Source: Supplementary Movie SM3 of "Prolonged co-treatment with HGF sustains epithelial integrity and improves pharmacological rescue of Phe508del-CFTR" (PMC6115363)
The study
The authors use human bronchial epithelial CFBE cells expressing the cystic fibrosis mutant chloride channel Phe508del-CFTR, and test how hepatocyte growth factor (HGF) affects the action of the corrector VX-809 and the potentiator VX-770.

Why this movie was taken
It is one of five representative recordings (SM1 to SM5) of an iodide influx assay in cells polarized on porous filters. The cells carry a halide-sensitive YFP (green), which is quenched when iodide enters. Filters had 48 h of DMSO or VX-809, with or without HGF for the last 24 h. Iodide and forskolin were pumped onto the apical side, with or without acute VX-770 and the CFTR inhibitor inh172. Which of these conditions SM3 shows is not stated. Images are XZ (side-view) confocal sections through a 10x objective. By the methods, about 10 s of baseline precede iodide addition, followed by 110 s of recording. The printed clock runs 00:00 to 01:59, read as min:s, over 120 frames, so about 1 s per frame. Scale bar length not given.

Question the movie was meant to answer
Does the YFP signal of the cells change over the recording, and if so when, how fast and how much?

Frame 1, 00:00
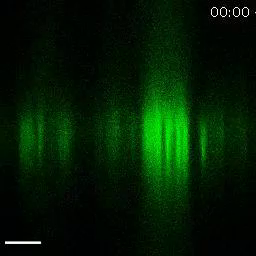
These bronchial epithelial cells form a polarized sheet on a porous filter, with the apical membrane facing the fluid that will soon carry iodide. Normally CFTR sits in that membrane and, once cAMP-activated PKA phosphorylates it, lets chloride and other halides through. Phe508del-CFTR misfolds, and most of it is degraded before reaching the surface. VX-809 helps more of it fold and escape, while VX-770 keeps surface channels open longer. In earlier work, HGF signalling through Rac1 and actin helped anchor rescued channels at the membrane. Forskolin will raise cAMP as iodide arrives, so the speed of YFP quenching should report how many apical channels are present and how active they are; a steady signal would mean little conductance, or channels blocked by inh172.

At 00:00 the cells should still be in the iodide-free baseline, with their YFP unquenched. One cluster shines strongly while cells on either side are much dimmer, most likely because they express different amounts of YFP; with a single frame, brightness says nothing about CFTR activity. Dark gaps probably hold cells with little reporter. The low-power objective stretches the signal along the apical-basal axis, so cell height cannot be read. Each cell's later signal must be compared with its own starting level.

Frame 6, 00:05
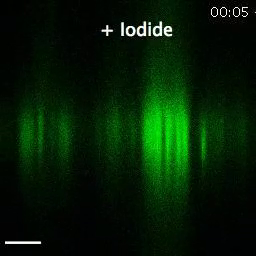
The epithelium holds its intracellular halide steady through these five seconds: the bright cluster and its dimmer neighbours each keep about their starting YFP signal, with no change beyond frame-to-frame flicker. Bleaching or drift in brightness is therefore too small to see on this timescale. The brightest cells are bright but not clipped at the detector limit, so a later loss should show in them as well as in the dimmer cells.

The iodide label first appears at 00:05, earlier than the roughly 10 s baseline in the methods, and probably marks the pump starting. Unchanged YFP at that moment says nothing yet about CFTR. Iodide must first mix into the apical fluid and cross the membrane, while forskolin has to activate adenylyl cyclase so that cAMP and PKA can phosphorylate whatever Phe508del-CFTR is at the surface. Those steps typically take seconds to tens of seconds, so CFTR-dependent quenching should come later, unless some channels are already active.

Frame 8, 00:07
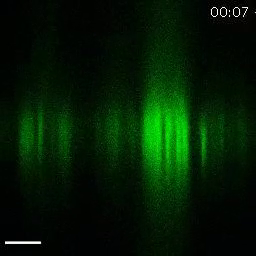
The epithelium may be admitting its first iodide: over these two seconds the YFP signal of the bright cluster dips by about 2%, just past its frame-to-frame flicker, while the dimmer cells are too noisy to show so small a change. The cells stay in place to well within one cell width, so movement is unlikely to be imitating a large loss.

The iodide label is gone by 00:07, but it probably just announced the addition; the methods describe no washout, so iodide should remain on the apical side. A dip this small cannot yet be told from noise. If it is quenching, iodide reached the membrane almost at once and found some pathway already open, because forskolin has had little time to raise cAMP and activate PKA. Incomplete mixing would keep the early loss small even in cells with many channels, so this moment does not separate well-rescued Phe508del-CFTR from poorly rescued or inhibited channels.

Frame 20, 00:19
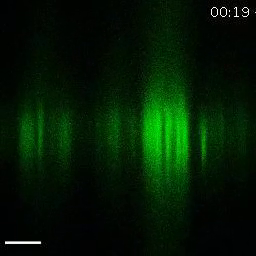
The epithelium is now taking up iodide: by 00:19, about 14 s after the label, the bright cluster has lost about 8% of its starting YFP signal, falling at roughly 0.5% per second. The narrow cell beside it and several dim cells fall too, by a few percent up to more than 10%, while two dim cells barely change. The sheet shifts slightly in depth soon after the addition, probably pushed by the fluid, but the loss remains when each cell is followed through that shift.

A steady signal before the label and a fall just after it are what iodide binding to cytosolic YFP would produce. Bleaching should have been running from the first scan, and should take a similar fraction from every cell. The prompt start suggests that some anion pathway was already open, since forskolin arriving with the iodide would need time to work; in a related protocol from the same group cells were stimulated for 30 min beforehand (PMC8727755). That pathway could be Phe508del-CFTR already at the apical surface or a CFTR-independent leak. The pace is moderate, which fits a modest apical conductance.

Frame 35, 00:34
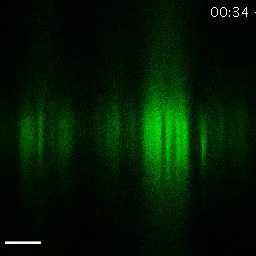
Iodide keeps entering, but more slowly: the bright cluster is now about 12% below its starting YFP signal, and the narrow cell beside it has fallen by about as much. Most dim cells are also lower than at 00:19. The loss runs at roughly 0.3% per second, about half the pace just after the label.

Slowing is expected once iodide is inside. Each ion that enters weakens the driving force for the next, and as YFP binds more iodide each further ion removes less of its signal. The curve shows no acceleration, so forskolin is not visibly recruiting a large extra conductance through cAMP and PKA as time passes. The total conductance therefore looks modest: either a limited number of Phe508del-CFTR channels at the surface, or channels that seldom open, which is the known gating defect of the human mutant (PMC6689747). Partial block by inh172, or a leak through other anion pathways, could give a similar slow entry, so the treatment cannot be read from this.

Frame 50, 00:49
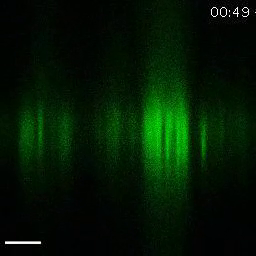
The epithelium continues to gain iodide at a declining pace: by 00:49 the bright cluster has lost about 16% of its starting YFP signal and the narrow cell slightly more or about the same. The fading first seen soon after the label has thus persisted in the same cells for more than half a minute, far beyond flicker.

The cells differ in how much they lose. One dim cell close to the narrow cell is down by about a quarter, while two other dim cells are down by only a few percent. Under equal illumination bleaching should take a similar fraction from all of them, so the spread points to cells with different halide conductance, although out-of-focus light makes the dim values less certain. Iodide leaving basolaterally as fast as it enters would also slow the fall, but this signal cannot show it. The reading is moderate uptake through a limited conductance, rather than a closed membrane.

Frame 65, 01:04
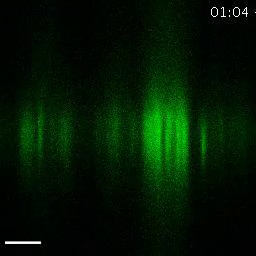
Iodide still accumulates slowly: about a minute after the label, the bright cluster is nearly 20% below its starting YFP signal, and the narrow cell beside it has lost at least as much. There is no sudden drop; the loss now runs at about 0.15% per second.

The cluster no longer fades evenly. From about 00:45 its narrow middle part loses several percent more than the parts on either side. If that part is a separate cell, it may have more apical conductance, or clear iodide less well across its basolateral membrane; local bleaching or a small change in which cells overlap there could do the same. Bleaching may contribute to the late, slow phase everywhere. It explains the earlier phase less well, because the fall started with the iodide and has slowed several-fold since. How the conductance divides between Phe508del-CFTR and other anion pathways cannot be told without inh172.

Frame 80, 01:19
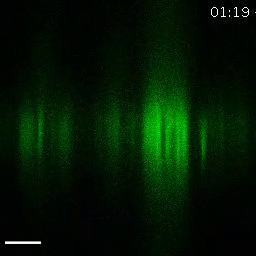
Iodide entry is tailing off: the bright cluster is about 21% below its starting YFP signal at 01:19, only a percent or two lower than at 01:04, and the narrow cell follows it. The middle part of the cluster stays fainter than its flanks, but the difference is no longer growing.

The cells may be approaching a balance in which iodide entering apically is nearly matched by iodide leaving, or exchanged for internal chloride until little net change remains. Inactivation of Phe508del-CFTR could also slow entry, and the movie cannot separate these. The fall does not speed up, so there is no sign of channels being progressively recruited as a forskolin response builds. In other epithelial recordings forskolin-driven currents can take a minute or more to develop, so a late contribution that merely sustains the slow entry remains possible, as does slow bleaching.

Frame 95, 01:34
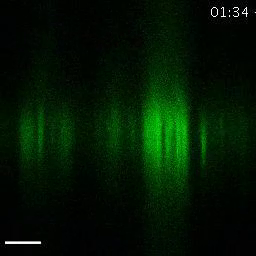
The epithelium has almost stopped gaining iodide: over these 15 s the bright cluster loses only another percent or so, to about 22% below its starting YFP signal, and the narrow cell changes as little. One dim cell near the cluster wavers from moment to moment, but its lower level has lasted since the early fall.

The shape of the response is now clear: a fall that begins with the iodide, is steepest in the first 15 s or so and then flattens. That is what a limited apical conductance filling the cells toward a steady level would give. The fall itself also shows that iodide reached the cells, so failed delivery is an unlikely reason for the modest size. Most YFP remains unquenched, so internal iodide has probably stayed well below the level outside. A modest number of active Phe508del-CFTR channels would fit, as would partly blocked channels or a CFTR-independent leak.

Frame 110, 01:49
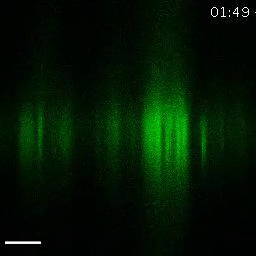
The epithelium stays near its new, lower level, about 104 s after the label: the bright cluster is roughly 23% below its starting YFP signal, and the narrow cell about as much or slightly more. The changes since 01:34 are around one percent, close to flicker.

The cells settle at different levels. A dim cell near the narrow one has lost about a third of its signal, while two others have lost less than a tenth, so halide conductance or iodide clearance probably varies from cell to cell. The inward iodide gradient favours entry but a negative cell interior opposes it, and open CFTR can also swap external iodide for internal chloride; the level each cell reaches therefore reflects more than channel number. Assigning it to rescued Phe508del-CFTR would need the matched recordings with and without VX-770 and inh172.

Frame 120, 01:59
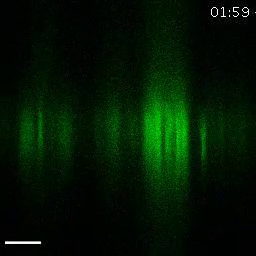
The epithelium ends the recording partly quenched: the bright cluster has lost about a quarter of its starting YFP signal, the narrow cell beside it about as much or slightly more, and the dim cells from less than a tenth to about a third. Over these last 10 s every cell stays within flicker, so there is no late surge of iodide entry.

Across the whole movie the cells quench with a clear onset, at or just after the iodide label, an early rate of about 0.5% per second, and a slow tail about six times weaker. Bleaching may feed the tail, but not easily the onset or the unequal losses. The apical halide conductance is therefore modest rather than absent. That would fit partly rescued Phe508del-CFTR, for example channels that seldom open without VX-770, but a basal leak or incomplete inh172 block is not excluded. This recording alone cannot identify the treatment or show what HGF did.

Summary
CFBE cells form a polarized sheet in which apical CFTR, once forskolin raises cAMP and PKA phosphorylates it, can admit iodide that quenches cytosolic YFP. Phe508del-CFTR is mostly degraded before reaching the surface; VX-809 rescues some, and VX-770 raises its open probability.

From 00:00 to 00:05 the epithelium holds its YFP signal. Within about two seconds of the iodide label it begins to quench. The bright cluster is about 8% down by 00:19, 12% by 00:34, 16% by 00:49 and 21% by 01:19, then flattens near a quarter by 01:59. The narrow cell beside it loses about as much or slightly more, and the dim cells lose from less than a tenth to about a third.

The cells therefore take up iodide at a moderate and declining pace. Their apical halide conductance is probably modest: larger than in a sealed membrane, smaller than strong rescue with effective potentiation would be expected to give.

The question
Yes. The cells' YFP signal is flat before iodide and starts to fall at or just after the label (00:05 to 00:07). The bright cluster falls at about 0.5% of its starting signal per second until about 00:20, at 0.25% per second until 00:50, and at less than 0.1% per second after 01:20. It loses about a quarter in total, with no single sharp step. The cluster is not clipped at the start, and a small shift of the sheet in depth does not explain the loss. These values come from displayed brightness, so they are approximate.

The companion recordings put this in context. Their brightest cells lose about 4 to 5% (SM5), 10% (SM1), 16 to 18% (SM2) and 40 to 43% (SM4) over the same time, so SM3 is the second strongest response of the five. If scanning was comparable, the near-flat SM5 means that bleaching can explain only a minor part of the fall in SM3. The movie answers when, how fast and how much. It does not show which treatment was used, or how much of the entry is through CFTR; that needs the condition of each movie and an inh172 match.

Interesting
First, the cells quench unequally: one dim cell near the narrow one loses about a third, while two others lose less than a tenth. Conductance, iodide clearance or residual out-of-focus light could differ between them. I have moderate confidence in the spread, less in its cause. Single-cell traces with and without inh172 would test it. The cells also differ greatly in YFP signal before iodide arrives, which could reflect mosaic reporter expression or resting chloride; a halide-insensitive reference protein would separate these.

Second, the narrow middle part of the bright cluster fades several percent more than its flanks, mainly between about 00:45 and 01:05, and stays lower. One cell may have more conductance or clear iodide less well; bleaching or overlap with neighbours could give the same result. I am fairly confident of the difference, not of its cause. Higher-resolution single-cell traces, with inh172 and iodide-free controls, would test it.

Third, quenching begins within about two seconds of the label, sooner than fresh forskolin signalling might be expected to act. In HS-YFP assays forskolin is usually given minutes before iodide (PMC13299424), and for 30 min in a related protocol from the same group (PMC8727755). Either some channels here were already active, or part of the entry does not need CFTR activation. I have low confidence. Recordings without forskolin, and with inh172, would separate these.

